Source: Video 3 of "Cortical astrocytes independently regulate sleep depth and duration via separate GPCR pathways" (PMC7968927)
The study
The authors image calcium in astrocytes of the visual cortex of head-fixed mice during natural sleep and wake, while recording brain and muscle electrical activity and locomotion. They use designer receptors (DREADDs), switched on by the drug CNO, to manipulate G-protein-coupled receptor pathways in astrocytes.

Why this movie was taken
It checks what the Gq-coupled receptor does to astrocyte calcium in un-anaesthetised mice, which had not been reported before. Layer 2/3 astrocytes of primary visual cortex express the calcium sensor GCaMP6f (white on black, brighter when calcium rises) and hM3D(Gq)-mCherry, the Gq-DREADD; mCherry is not shown as a separate colour. Single panel, two-photon imaging through a cranial window. The movie starts immediately after intraperitoneal CNO (1 mg/kg) and covers 20 min. Images were acquired at about 1.7 Hz; the captioned 30 Hz appears to be playback rate. No clock is printed. Scale bar 50 µm.

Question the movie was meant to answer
How does astrocyte calcium activity behave over the 20 min after CNO is given, and where in the field and in the cells?

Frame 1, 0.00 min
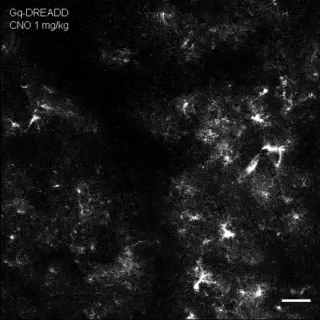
Each astrocyte in layer 2/3 of visual cortex fills its own territory with a soma, a few thick branches, a sponge of fine processes around synapses, and endfeet that wrap blood vessels. In other work, astrocyte calcium rises both in small local events within processes and in larger events shared across many cells, the latter often driven by noradrenaline during arousal (PMC10110578) and locomotion. Much of this runs through Gq receptors: phospholipase C makes IP3, which opens IP3 receptors (mainly type 2) on the endoplasmic reticulum. hM3D(Gq) lets CNO drive that pathway from within the astrocytes, so the movie asks whether calcium then rises briefly, oscillates or stays high, and in which compartments.

The network may already be active, since GCaMP6f lights fine-process territories on both sides of the dark central band as well as several somata with stubby branches. One frame cannot separate raised calcium from strong sensor expression, so this could also be baseline. Injected CNO must still be absorbed and reach the brain, so any activity this early would more likely come from handling and injection. The bright, elongated strips bordering a dark gap are probably endfeet along a vessel, and the broad dark bands are probably vessels or their shadows.

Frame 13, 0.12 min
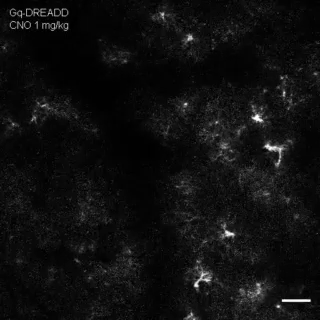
Astrocytes across the field are coming down from a shared calcium rise already under way when the movie began. Over about 7 s, GCaMP6f falls progressively in fine-process territories on both sides of the dark central band, losing roughly a third of its signal. The presumed endfoot strip fades to background, while the branched structure beside it dims but stays bright.

Decay over seconds fits calcium being pumped back into the endoplasmic reticulum and out of the cell as IP3 falls. The likely trigger is noradrenaline released by the handling and injection; CNO has had little time to act, and this is a fall rather than a rise. Several somata and thick branches remain bright, which may reflect dense sensor or calcium that clears more slowly from thicker compartments.

A slight change in focal depth could contribute: one small cell near a vessel-like band changes shape and becomes more compact as its surroundings dim.

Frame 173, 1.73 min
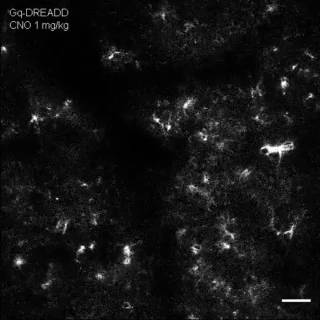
The astrocytes first go quiet, then begin a new, staggered wave of calcium activity. By 0.4 min somata, branches and endfeet have dimmed to a low level that holds to about 0.7 min, so their earlier brightness was largely calcium rather than dense sensor alone. One cell beside the dark vessel-like band then lights up from about 0.7 min, peaks near 1.0 min and fades. A branched cell left of the band follows at about 0.9 min, the band-edge cell and a paired-wall endfoot at about 1.05 min, and central and lower cells from about 1.2 min; by 1.7 min sites are active on both sides.

GCaMP6f brightens most in compact structures: a pair of parallel walls with a dark core, and small rings, probably endfeet around capillaries, as well as cell bodies. Fine-process territories rise slowly and less. The paired-wall structure stays bright for at least 40 s, while a spindle-shaped neighbour flares and largely fades, so sites follow separate time courses.

This scattered recruitment over about 30 s suggests CNO beginning to drive Gq and IP3 release, with each cell crossing threshold in its own time. The first site is a cell beside the band rather than a capillary endfoot, so endfeet do not clearly lead. Arousal or locomotion remains possible, though it would usually recruit cells more synchronously.

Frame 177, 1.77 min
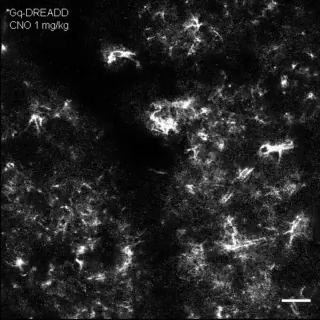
Astrocytes across the field join a shared calcium rise that roughly doubles GCaMP6f in fine-process territories on both sides of the dark band within about 2 s. A cell at the band's edge fills out from a few spots into a dense tangle, and branched cells show more of their arbor. Pairs of parallel walls, probably endfeet along capillaries, sharpen, and a long one appears beside a branched astrocyte at lower right.

Meanwhile a small ring and a wall pair at lower left disappear, and another ring becomes diffuse, so the brain has probably also shifted in depth, bringing other structures into focus. A shift alone would be expected to brighten some places and dim others; the increase in every territory makes calcium the better explanation for most of the change. The already bright paired-wall endfoot persists, slightly reshaped.

If the mouse moved, arousal-driven noradrenaline could add endogenous Gq signalling to any CNO effect. In other work, arousal evokes large, widespread, short-lived astrocyte calcium rises that depend on IP3 and noradrenergic input (PMC10110578). Such synchrony weakens an attribution to CNO alone.

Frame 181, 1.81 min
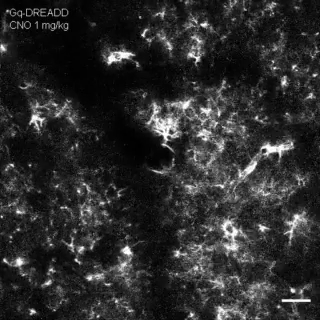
Astrocyte calcium keeps climbing across the field: GCaMP6f in fine-process territories on both sides of the dark band is about a quarter brighter than 2 s earlier, although the focal plane has moved again. A passing plane alone would be less likely to show brighter tissue at each new depth, so the shared rise gains support, though its exact size is uncertain.

The new plane shows how astrocytes cover the vessels. Two separate wall pairs are replaced by a continuous sheath that joins the persistently bright endfoot, probably one capillary branch. The dense cell at the edge of the dark band extends processes to a thin arc around a dark lumen, probably endfeet on a larger vessel. Meanwhile the long wall pair at lower right vanishes, and a ring appears where the branched cell was, so these are mostly depth changes rather than calcium spreading along vessels. The spindle neighbour's earlier fading may also have been partly focal. Movement-linked noradrenaline and CNO remain inseparable.

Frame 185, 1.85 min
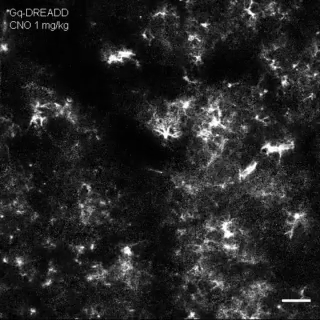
The astrocytes begin to come down from the shared calcium rise: in this 2 s step GCaMP6f falls by about a fifth in fine-process territories on both sides of the dark band, so clearance already outpaces release there. The two capillary endfoot segments and the lower-right soma fall less, and the dense cell at the band's edge keeps its fan of processes, so thicker compartments hold calcium longer, although their brightest parts are near the top of the display range.

The brain also shifts in depth. Within about 1 s, the sheath along the capillary separates back into two wall pairs and the arc around the larger lumen shrinks to a sliver. Both match the arrangement before the last shift, so the tissue is probably settling back after a movement. A branched astrocyte comes into view above the capillary for the same reason, or because its own calcium rises.

The ring at lower right becomes a solid, branched body, so it may have been a soma around a sensor-poor nucleus; my reading of such rings as capillary endfeet is less secure.

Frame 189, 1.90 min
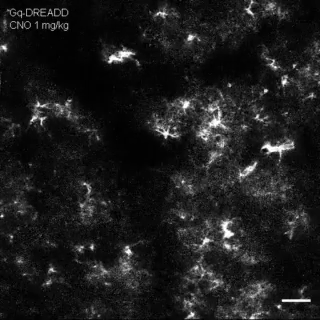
Astrocyte calcium keeps falling in the fine processes while staying higher in the capillary endfeet and a few compact cells. Over about 3 s, GCaMP6f dims on both sides of the dark band: the mottled territories at lower left fade, several small spots at the top disappear, and the dense cell at the band's edge loses much of its fan but keeps its thick basal branches. The two endfoot segments and the compact body below them lose less, though partial display saturation can hide some of their fall. Fine processes hold little cytoplasm, so calcium could clear from them faster than from thicker compartments.

The brain is still shifting slightly in depth, however. The branched cell at lower right loses its bright centre but keeps a faint branch, a small ring opens below the central branched astrocyte, and a new compact body appears at lower centre. The size of the dimming is therefore only partly interpretable. Such a fast fall fits either a brief movement-linked input or a transient first response to Gq drive; neither is established.

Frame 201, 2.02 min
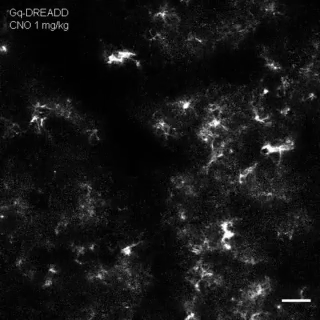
The shared calcium rise keeps fading, leaving high calcium in only a few compact compartments. Over about 7 s, GCaMP6f dims in fine-process territories on both sides of the dark band, mostly in the first few seconds. The upper capillary endfoot, the compact body below it and the dense cell across the band stay bright, while one small soma near the endfoot brightens further. The lower endfoot segment dims and changes outline, so the two segments no longer match; this could be local calcium clearance or a slight tilt of the vessel out of focus.

Depth is still drifting: the cell at the band's edge loses the thick basal branches I took as persistently bright and shows a different tangle, while a thin process sharpens below the central branched astrocyte. Its earlier loss of fan was therefore probably partly focal.

Decay within seconds fits reuptake and extrusion outpacing IP3-driven release in the fine processes. The bright compartments were dim at 0.4 min, so they probably hold raised calcium rather than just dense sensor. In other work, astrocyte signals appear first in processes and grow larger and later in somata (PMC10278990), which this soma's delay resembles. CNO and noradrenaline cannot yet be told apart.

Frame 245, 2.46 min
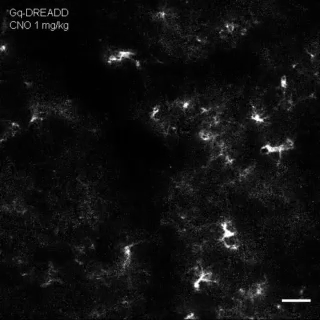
The astrocytes produce a second, smaller shared calcium rise near 2.2 min, then settle towards lower calcium. GCaMP6f in fine-process territories on both sides of the dark band climbs by about a third at 2.18 min, and falls back within about 5 s. The capillary sheath and the long wall pair at lower right come into view with it, so a depth shift accompanies the rise, but the brightening of all territories together supports calcium.

Afterwards fine processes end dimmer than before, and the lower endfoot segment fades. The upper endfoot and the dense cell across the band stay bright but lose about a third of their signal from the 2.2 min peak, so calcium clears from them more slowly than from the fine processes. Two cells peak late and outlast the shared rise: a small soma near the upper endfoot, bright to the end, and an astrocyte at lower centre with thick bright branches from about 2.1 min. These may be single-cell calcium rises prolonged in the soma, though some of the changing outlines fit drift into focus.

Repeated rises fit IP3-driven release and refilling, whether noradrenaline or CNO supplies the drive.

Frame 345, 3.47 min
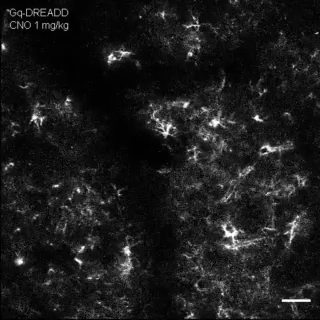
The astrocytes stay fairly quiet at first, produce a small multi-cell rise near 3.0 min, then enter a large shared calcium rise within the last few seconds. Before these, the lower-centre astrocyte fades by 2.8 min. From about 2.9 to 3.05 min a branched cell left of the dark band, cells in the central cluster, the band-edge cell and small bodies at lower left brighten, and fine processes rise by about a fifth before falling back. From about 3.4 min GCaMP6f doubles in fine-process territories on both sides of the band, and the cell at its edge shows a bright arbor.

Depth still contributes. The long wall pair seen in earlier rises is visible again near 3.0 min and at 3.47 min, now joined to a branched astrocyte with a dark centre, probably a soma and its capillary endfeet. Its repeated appearance with rises could mean endfoot calcium or a plane reached whenever the mouse moves. The upper endfoot and the dense cell across the band brighten as well, by roughly a third.

Such synchrony fits movement-linked noradrenaline, but CNO could be adding Gq–IP3 drive.

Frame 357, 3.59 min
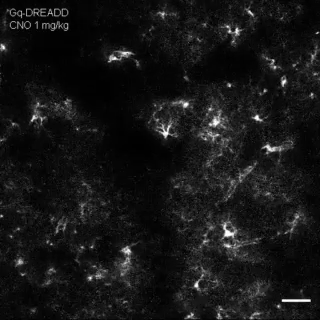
The astrocytes pass the peak of this shared calcium rise and fall most of the way back within about 7 s. GCaMP6f in fine-process territories climbs slightly for the first 2 s, then falls on both sides of the dark band, yet it ends well above its level before the rise, with about a third of the increase remaining. Calcium is therefore only partly cleared, and some release probably continues. The long wall pair leaves focus and returns with its ring-shaped soma, so start and end depths are similar there; the dimmer surrounding processes therefore probably reflect calcium clearance, though other regions still differ in depth.

The soma and the central branched astrocyte stay bright, while the upper capillary endfoot is already back near its level before the rise. Fainter endfoot walls now reach toward the elongated cell farther right, suggesting two astrocytes contact one capillary.

The peak itself is as brief as an arousal response, whereas the raised floor left behind could reflect continuing Gq drive from CNO; neither is reported directly.

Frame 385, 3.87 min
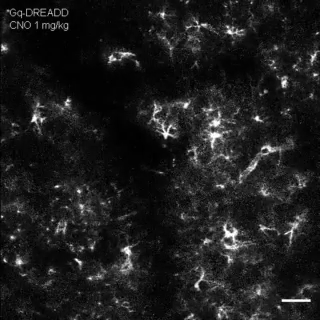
The astrocytes hold calcium at a raised floor for about 12 s, then begin another shared rise over about 5 s. Until about 3.8 min GCaMP6f in fine-process territories slips only slightly, staying roughly a third above its level before the 3.5 min rise, so this is a partial plateau between rises. At 3.82 min the same two wall pairs are in view as at 3.59 min, including the endfeet linking two lower-right astrocytes, yet these walls and several branches are brighter. That near-match in depth supports a real GCaMP6f increase.

One astrocyte in the central cluster starts earlier: its compact body and thick branches brighten from about 3.68 min and stay bright. This may be cell-autonomous release, although drift into focus could contribute.

By 3.87 min the brain has shifted again. The sheath joins the upper endfoot around a dark lumen, the linking walls break up and new branched cells appear near the top, so the final spread cannot all be calcium.

A new rise from an incompletely cleared floor fits CNO-driven Gq–IP3 signalling adding to or sensitising the response, but repeated arousal with movement can also explain it.

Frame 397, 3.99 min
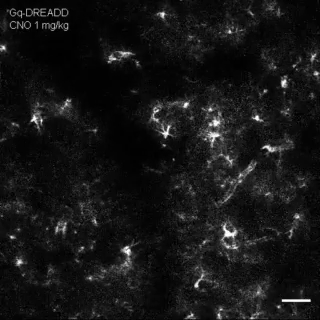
The astrocytes let this shared calcium peak subside within about 7 s, again falling to a raised floor rather than to quiet. GCaMP6f in fine-process territories has already dimmed left of the dark band by 3.93 min, while on the right it fades more gradually through 3.99 min; it remains about a third above its level before this series of rises began near 3.4 min. Clearance therefore does not catch up fully with release, and the central branched astrocyte, the upper endfoot and the dense cell across the band are still bright.

Depth again limits the reading. The continuous capillary sheath splits back into two segments, the lower one then shows a longer stretch, and the branched cells near the top largely vanish, so part of the earlier spread was focal.

The lower-right astrocyte stays bright, its body now lying between two dark rounds, the lower one meeting the long wall pair at 3.93 min. These rounds could be vessel lumens or unlabelled neuron bodies, so my reading of a dark nucleus is less secure.

Brief peaks fit movement-linked noradrenaline; the persistent floor beneath them is what CNO-driven Gq signalling could add, though the movie does not report either input.

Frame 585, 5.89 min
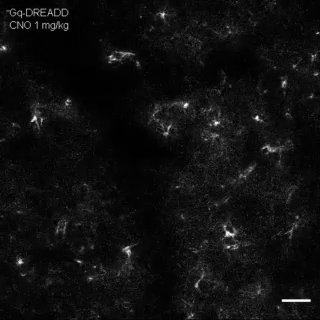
The astrocytes fire another large shared calcium rise near 4.2 min, about as strong as the one before it, then two smaller ones near 4.9 and 5.2 min, and only afterwards settle to a lower level. Each time GCaMP6f brightens in fine-process territories on both sides of the dark band within a few seconds. The 4.2 min rise then decays slowly over about 30 s, with a compact cell beside the lower-right astrocyte briefly bright, while the two later ones fade faster. Peaks shrink from one to the next, which fits weakening release or input.

Depth shifts accompany these peaks: branched cells appear near the top and the upper and lower endfoot segments nearly join, so their size is uncertain. The final plane closely resembles that at 3.99 min, which favours real calcium clearance by 5.89 min. The dense cell across the band, the lower-right soma and the central cluster lose a third or more of their signal, at least as much as the fine processes, so part of their lasting brightness was raised calcium.

Fine processes still sit above the quiet level of 0.4 to 0.7 min, so the network has not returned fully to it. Fading noradrenaline, early receptor desensitisation or store depletion under Gq drive could each explain the decline.

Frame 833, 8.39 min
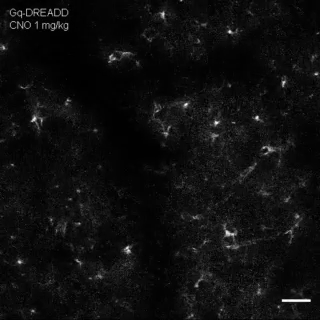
The astrocytes let calcium climb slowly from about 6.4 min, add one more shared rise that peaks near 7.06 min, and then drop abruptly to a low, flat level at about 7.4 min. Before the peak, small spots at lower left and the branched cell at far right brighten by 6.72 min. At the peak GCaMP6f is higher in fine-process territories on both sides of the dark band, and in endfeet: the capillary sheath becomes continuous down to a small bright body, and the walls linking the two lower-right astrocytes brighten. Calcium then stays moderately raised for about 15 s and falls within about 10 s, together in somata, endfeet and fine processes. Fine processes end at or slightly below their 5.89 min level.

Depth contributes, since the linking walls and a new cell near the top remain visible at 8.39 min while the tissue is dim. The general dimming around them still favours calcium clearance.

A raised minute ending in a field-wide drop suggests release stopping in all cells at once, either because a shared input such as noradrenaline ended or because Gq drive had exhausted the release machinery. The rise itself shows that stores and receptors were not yet silent at 7 min.

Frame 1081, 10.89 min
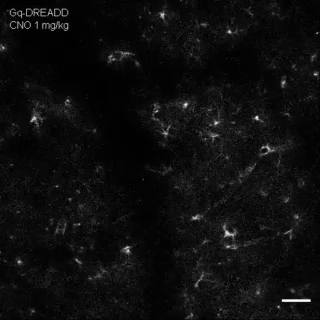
The astrocytes remain quiet throughout these 2.5 min, with no shared calcium rise comparable to the earlier ones and GCaMP6f in fine-process territories ending slightly dimmer than it began. The quiet is static rather than dark: somata, endfeet and fine processes all sit above their levels at 0.4 to 0.7 min, so resting calcium may be modestly raised, although a different focal depth could contribute.

The main changes are at vessels. Near 9.2 min the capillary sheath brightens and joins the ring-like upper endfoot while small bodies and a process by the dark band appear; the tissue brightens by less than a tenth. The sheath joins again near 10.47 min. A process from the branched cell at the band's edge also reaches a thin arc around a dark lumen, clearest at 10.47 min and nearly gone by 10.89 min. Such outline changes fit tissue shifting in depth, though local endfoot calcium could add to the sheath.

Losing both shared rises and most local flares makes Gq desensitisation, IP3-receptor inactivation or store depletion more plausible. Low arousal could explain it too.

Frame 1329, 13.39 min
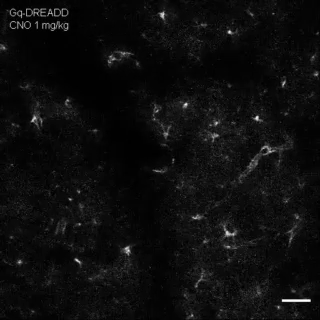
The astrocytes stay quiet for another 2.5 min, so no shared calcium rise has occurred in more than 6 min. GCaMP6f in fine-process territories on both sides of the dark band ends slightly dimmer, while somata and thick branches keep their signal, all still above the quiet level of 0.4 to 0.7 min.

Endfeet again change most. The capillary sheath brightens to about 11.72 min, when faint walls trace the vessel to the small bright body, then partly fades but stays joined to the upper endfoot. Local endfoot calcium could contribute, though a shift in depth would also expose more wall. The arc beside the dark band repeatedly changes outline, fitting drift or possibly a change in vessel diameter.

Such lasting quiet, now well after CNO, fits Gq-driven store depletion or desensitisation, but low arousal fits too. The shifts are small and may be slow drift, so they do not test whether movement still evokes calcium.

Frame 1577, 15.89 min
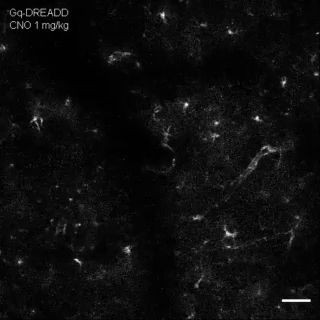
The astrocytes stay quiet, extending the lull to almost 9 min since the last shared calcium rise. GCaMP6f in fine-process territories stays low on both sides of the dark band, and the compact somata keep nearly the same brightness throughout, so even single-cell flares are not evident.

Endfoot outlines change most. The capillary sheath dims by 13.80 min, returns by 14.64 min, thins and recovers, while a process from the branched cell at the band's edge comes to trace an almost complete arc around the larger lumen. Without clearly brighter surroundings, this fits small shifts in depth better than calcium waves. A thin wall now reaches the elongated cell at lower right, supporting two astrocytes contacting one capillary.

So long a silence is more than a gap between arousal events would easily explain, which makes Gq-driven store depletion, IP3-receptor inactivation or desensitisation more plausible. Unbroken low arousal remains possible, because the animal's state is not shown. If Gq drive is the cause, CNO probably contributed to the early rises as well.

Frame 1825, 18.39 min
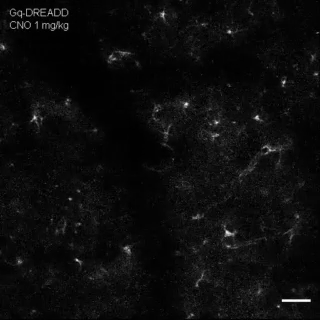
The astrocytes remain quiet, with no shared calcium rise for about 11 min. GCaMP6f stays low in fine-process territories on both sides of the dark band, and the same somata and thick branches persist, most of them dimming gradually by about a tenth to a fifth.

Only the endfeet vary noticeably. The capillary sheath thins by 16.30 min, strengthens by 17.55 min, when a faint wall runs to the small bright body, and weakens again by 18.39 min. The arc around the larger lumen breaks up early and stays faint. With no matching rise in nearby cells, small depth shifts explain this best.

Early rises followed by lasting silence fit strong Gq drive that depletes stores, inactivates IP3 receptors or desensitises the receptor. Earlier in vivo work, as reviewed, found plateaued rather than multi-peak responses at this CNO dose (PMC10083367); here repeated peaks give way to a static level. Low arousal remains possible. The slow, shared dimming could be calcium returning towards rest, sensor bleaching or focal drift, which one sensor without a reference cannot separate; none of these would abolish visible events.

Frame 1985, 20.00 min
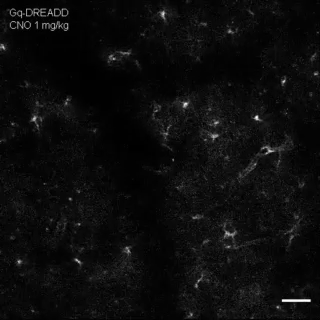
The astrocytes end the movie still quiet, almost 13 min after the last shared calcium rise. GCaMP6f varies little in fine-process territories on both sides of the dark band, and no soma flares, so oscillation has stopped. The level is not fully at rest either: it remains somewhat above that of 0.4 to 0.7 min, by about 10 to 30% in fine processes and more in many somata and endfeet, so a low static elevation of calcium is possible unless focal depth explains it. The capillary sheath thickens and thins without a trend, and the arc around the larger lumen breaks into fragments. By 20 min the lower-right astrocyte's branches trace more of a dark round above its body while the body dims slightly; this fits a small depth shift.

Over the whole movie, staggered activity from about 0.7 min leads to a dominant shared rise at 1.8 min, further rises to 5.2 min and a last one at 7.06 min, then silence. This fits CNO driving Gq–IP3 release that then silences itself, probably through store depletion, IP3-receptor inactivation or receptor desensitisation. In the study's example movies without a DREADD, and with Gi-DREADD plus the same CNO dose, shared rises keep recurring to the end, so CNO as such is an unlikely cause. Arousal in this animal is not reported.

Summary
Layer 2/3 astrocytes can convert Gq signals into calcium release: phospholipase C makes IP3, IP3 receptors open on the endoplasmic reticulum, and pumps then clear the calcium. hM3D(Gq) lets CNO drive this pathway alongside endogenous inputs such as noradrenaline.

GCaMP6f was already falling in the first seconds, probably after arousal from the injection, and reached a low level at 0.4 to 0.7 min. From about 0.7 min, cells and then capillary endfeet brightened one after another over about 30 s. A dominant shared rise followed at 1.8 min, when fine-process territories more than doubled across the field. Further shared rises came near 2.2, 3.0 (small), 3.5, 3.9, 4.2, 4.9 and 5.2 min. From 3.5 to about 4.5 min they rode on a raised floor, and somata and endfeet declined over minutes. Calcium climbed again from 6.4 min, peaked at 7.06 min and dropped across the field at about 7.4 min. No shared rise and almost no local flares followed to 20 min; the field stayed flat, slowly dimming.

Early Gq drive that then silences itself fits this sequence best. Depth shifts accompany most early rises and make their size uncertain, but similar outline changes late on alter fine-process signal by less than a tenth, so they cannot account for the larger rises.

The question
Astrocyte calcium is active early as a burst of shared rises, then static, with no continuing oscillation. The active phase spans both sides of the dark vessel-like band and involves fine processes, branches, somata and endfeet. At the 1.8 min rise, fine processes gain and lose signal within seconds, while somata and endfeet hold it longer and some somata peak later. The late level lies below that at 0.00 min, which was itself within a rise, but above the quiet level at 0.4 to 0.7 min: at 8 to 9 min by about 40 to 60% in fine processes and more in many somata. A modest, slowly falling calcium plateau is therefore possible, although focus differs.

The movie answers the question well for time course, since about 12.5 min pass without an event. In the example without a DREADD, shared rises recur during wake and the longest gap is about 5 min; with Gi-DREADD and the same CNO dose the longest gap is about 6 min. Silence is thus not a general effect of CNO. These are single movies, and assigning the early rises to CNO still needs locomotion and brain-state records for this animal. The mechanism of silencing is not shown.

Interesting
1. Calcium events stop while the signal stays above the early quiet level. Continued Gq drive may hold calcium slightly raised yet block further release, through store depletion, IP3-receptor inactivation or receptor desensitisation. Confidence is high for the loss of events, moderate for the raised level, low for the mechanism. Store-targeted calcium sensors, an IP3 sensor, a calcium-insensitive reference and a later noradrenergic challenge could separate these.

2. The onset is staggered: one cell beside the dark band leads at 0.7 min, and endfeet and other cells follow from about 1.05 min. Cells may differ in receptor level, CNO arrival or threshold; endfeet do not clearly lead. Confidence is moderate for the order, low for the cause. The mCherry channel, fast volumetric imaging, a vessel dye and a vehicle control would test it.

3. Thin walls seem to link two lower-right astrocytes along one capillary (3.59, 8.39 min). They may share its coverage and perhaps coordinate vessel tone. Confidence is moderate for the contact, low for the function. Sparse two-colour labelling, a vessel dye and diameter measurements during CNO would test both.

